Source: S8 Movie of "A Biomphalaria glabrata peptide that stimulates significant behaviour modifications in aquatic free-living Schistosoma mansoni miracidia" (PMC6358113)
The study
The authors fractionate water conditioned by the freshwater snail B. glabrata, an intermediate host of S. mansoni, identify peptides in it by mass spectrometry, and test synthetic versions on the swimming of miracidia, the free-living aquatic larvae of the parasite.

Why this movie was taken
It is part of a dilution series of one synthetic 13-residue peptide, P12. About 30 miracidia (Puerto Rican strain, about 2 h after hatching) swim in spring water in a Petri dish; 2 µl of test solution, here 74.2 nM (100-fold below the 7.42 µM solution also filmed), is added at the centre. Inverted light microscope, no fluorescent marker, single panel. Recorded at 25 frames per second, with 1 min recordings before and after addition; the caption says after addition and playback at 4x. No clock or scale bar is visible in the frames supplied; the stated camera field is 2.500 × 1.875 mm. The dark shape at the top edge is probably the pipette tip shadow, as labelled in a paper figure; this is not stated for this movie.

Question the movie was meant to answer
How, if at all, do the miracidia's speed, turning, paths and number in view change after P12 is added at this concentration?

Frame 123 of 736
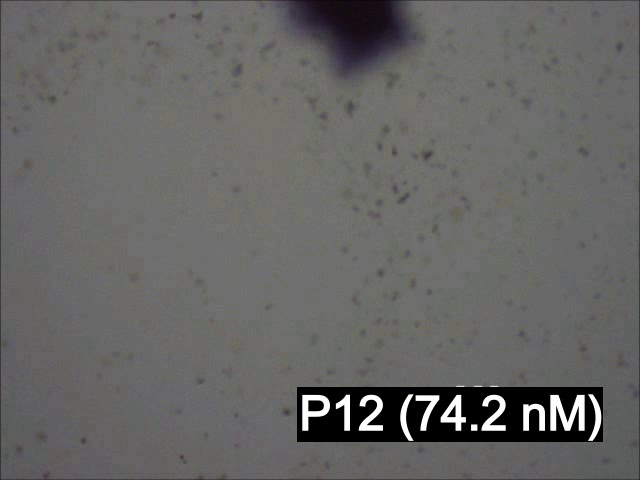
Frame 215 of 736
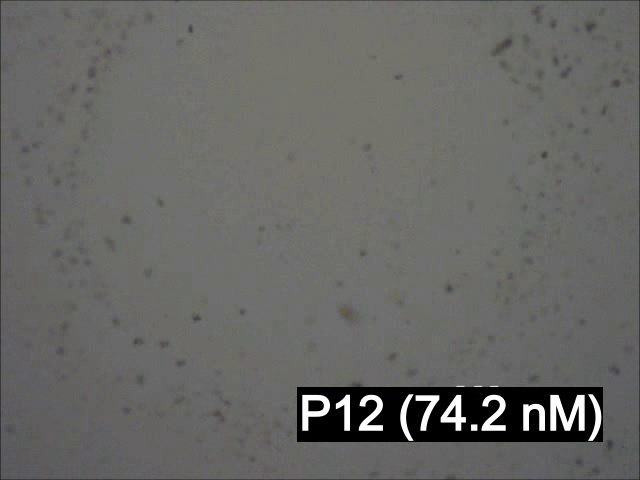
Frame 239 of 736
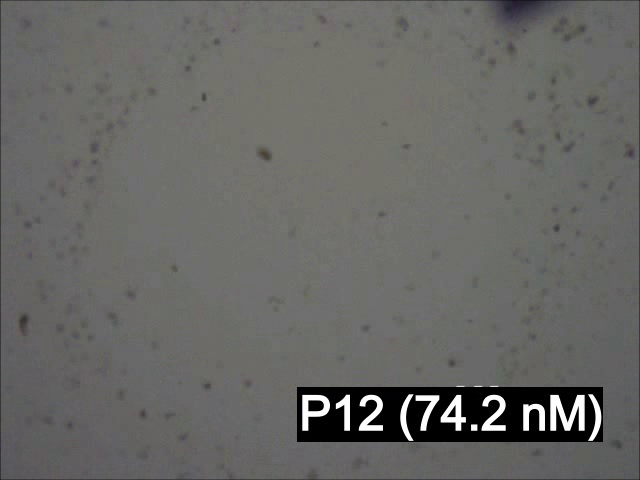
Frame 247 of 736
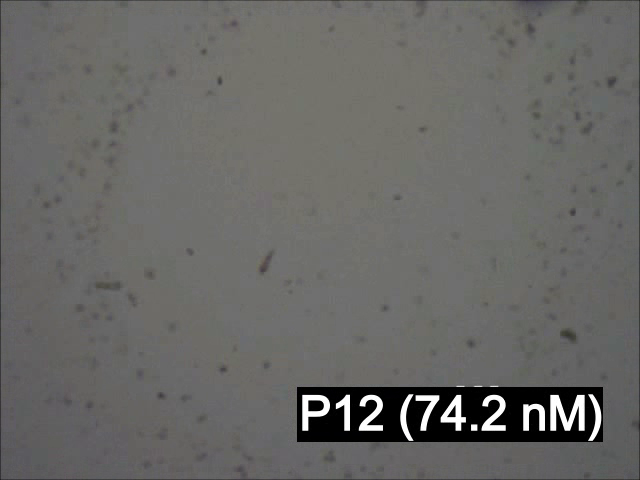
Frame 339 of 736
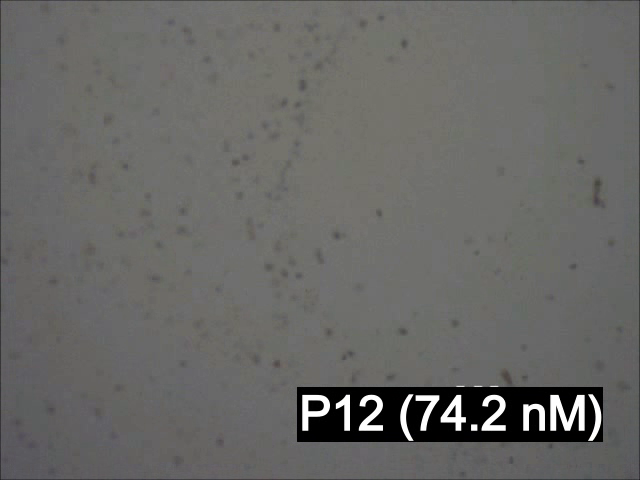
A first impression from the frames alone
The rise in larvae looks larger than slowing alone predicts. Seen: larvae in view go from fewer than one to about three, then four or five, while speed falls only about 1.8-fold. Established theory: when local speed alone changes, steady density rises roughly as one over speed, and more frequent random turning at constant speed does not concentrate animals without adaptation or gradient sensing. Inference: attraction, gradient-dependent turning, a shift toward the focal plane, lamp light or operator choice must supply the rest. This weakens the simple idea in my summary that slow turning alone gathers the larvae.

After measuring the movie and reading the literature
Parasite larvae gather more than slowing predicts
In this one movie about five times as many parasite larvae are in view after a snail peptide is added although they swim only about half as fast, so slowing alone does not account for it; the likeliest reason, larvae turning back at the edge of a scented patch, is already published but was not tested here.

A miracidium that slows inside a scented patch will be found there more often, roughly in proportion to one over its speed. The first reader said that larvae in this movie pile up more than that. In this one movie, the measurement agrees; why they do so was not tested.

Before the peptide is added, 0.75 larvae are in view on average. In steady views between frames 149 and 273 the mean is 3.9, with 5.5 in the fullest segment. Speed falls from 1.82 to about 1 mm/s. The count rises 5.2-fold (3.5-10.8) and slowing is 1.86-fold (1.56-2.26), leaving about a threefold excess (1.8-5.9). Later the count is about 2.4.

Moving the view does not make the first rise: the same piece of dish goes from 0.49 to 2.32 larvae, and detection threshold hardly matters. Counts also rise in 2 of 2 other P12 movies, and the highest dose, in a stationary view, goes from 0.24 to about 14 larvae. The excess over slowing could be tested in only one of those two. One control with water from another snail shows no sustained rise.

Several measurements speak against making more of it. The baseline lasts 17 seconds and drifts between 0.5 and 1.0. The control swings 2.9-fold between equal windows. Off-patch views hold between about 0.6 and 2.0 larvae, so the late counts on the patch are not clearly higher than outside it. Six trials in the paper at this dose show 6% slowing and no more larvae per minute, and the text says congregation was eliminated. The movie is stronger than that average.

Of the sources the reader listed, turning that depends on leaving the patch is the likeliest. Outward steps here turn more than inward ones, but larvae that leave straight drop out of the sample, and the difference in the highest-dose movie is small. The better evidence is published: PMC12704881 found that P12 gradients gather miracidia, that larvae leaving a snail-water cue turn more than those entering, and that uniform cue does not evoke the behaviour. Chance with few larvae remains a real rival; attraction from afar and pipetting flow are not excluded.

The source paper already plots the ingredients: at full dose speed falls 1.3-fold and larvae per minute rise 2.4-fold, without a comparison to one over speed.

So the excess is real in this movie, the argument against slowing alone is sound, and the probable biology is known.

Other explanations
1. Slowing alone at steady state (density proportional to 1/speed): predicts x1.9, seen x5.2; the within-movie excess interval excludes 1. Contributes. About 5% as full account.
2. Random turning at constant speed with no gradient sensing: established theory gives no concentration. About 2%.
3. Chance and non-equilibrium: about 30 larvae pipetted to the central region, 17 s baseline with long empty stretches, and a control that swings 2.9-fold between windows. For: no mean rise in six trials, off-patch counts up to 2.0. Against: S6 rises to about 60-fold its baseline. About 18%.
4. View moved to larvae: same-area rise is still x4.7 and S6's first part is stationary; may add to the later counts, including 5.5 at 255-273. About 5%.
5. Focus or detection: ratio stable across thresholds; vertical movement toward the bottom is not tested. About 3%.
6. Directed attraction from a distance, or pipetting flow bringing larvae in: not separable here. Counts rise between frames 149 and 273, after the pulse, which is against flow alone. About 5%.
7. Lamp light: S3 shows no sustained rise under similar recording. About 2%.

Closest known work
Nearest: PMC12704881 (opened in passages): whole-arena tracking of S. mansoni miracidia with snail water and P12. Same: P12 gradients cause accumulation; larvae leaving a snail-water cue turn more than those entering (boundary reaction, credited to older work); uniform cue causes no chemoklinokinesis. Left as new here: only the numerical comparison of count with 1/speed, in one movie at one dose; no such comparison appeared in the passages read.
PMC9589101 (opened in passages): same droplet assay with B. glabrata water; speed -22%, tracks/min +154%, duration of presence +104%. Same mismatch; no 1/speed comparison in the passages read.
PMC6744689 (opened in passages): same assay; velocity falls about 20%, tortuosity rises about 70%.
PMC6358113: source paper, opened.
PMC7960630 (bacterial chemokinesis) and PMC7369018: seen in search only, not opened.

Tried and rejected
Whole-movie detection with a loose background match gave tens of false larvae where debris drifted; segment-wise backgrounds replaced it (the first such run, a check, returned nothing). Segments 289-345 and 605-613 were rejected, as was the last frame of 561-571 (13 false objects). Tracks per minute rose (59 before, 134-188 in 149-273) but splitting inflates this, so no inflow claim is made. The inward/outward turn test is not relied on because of exit censoring. S6 speeds depend on the linking gate (0.47 vs 0.41 mm/s) and links among many larvae are uncertain. The S6 ink-mark threshold caught the whole field; that the view is fixed rests on the images.

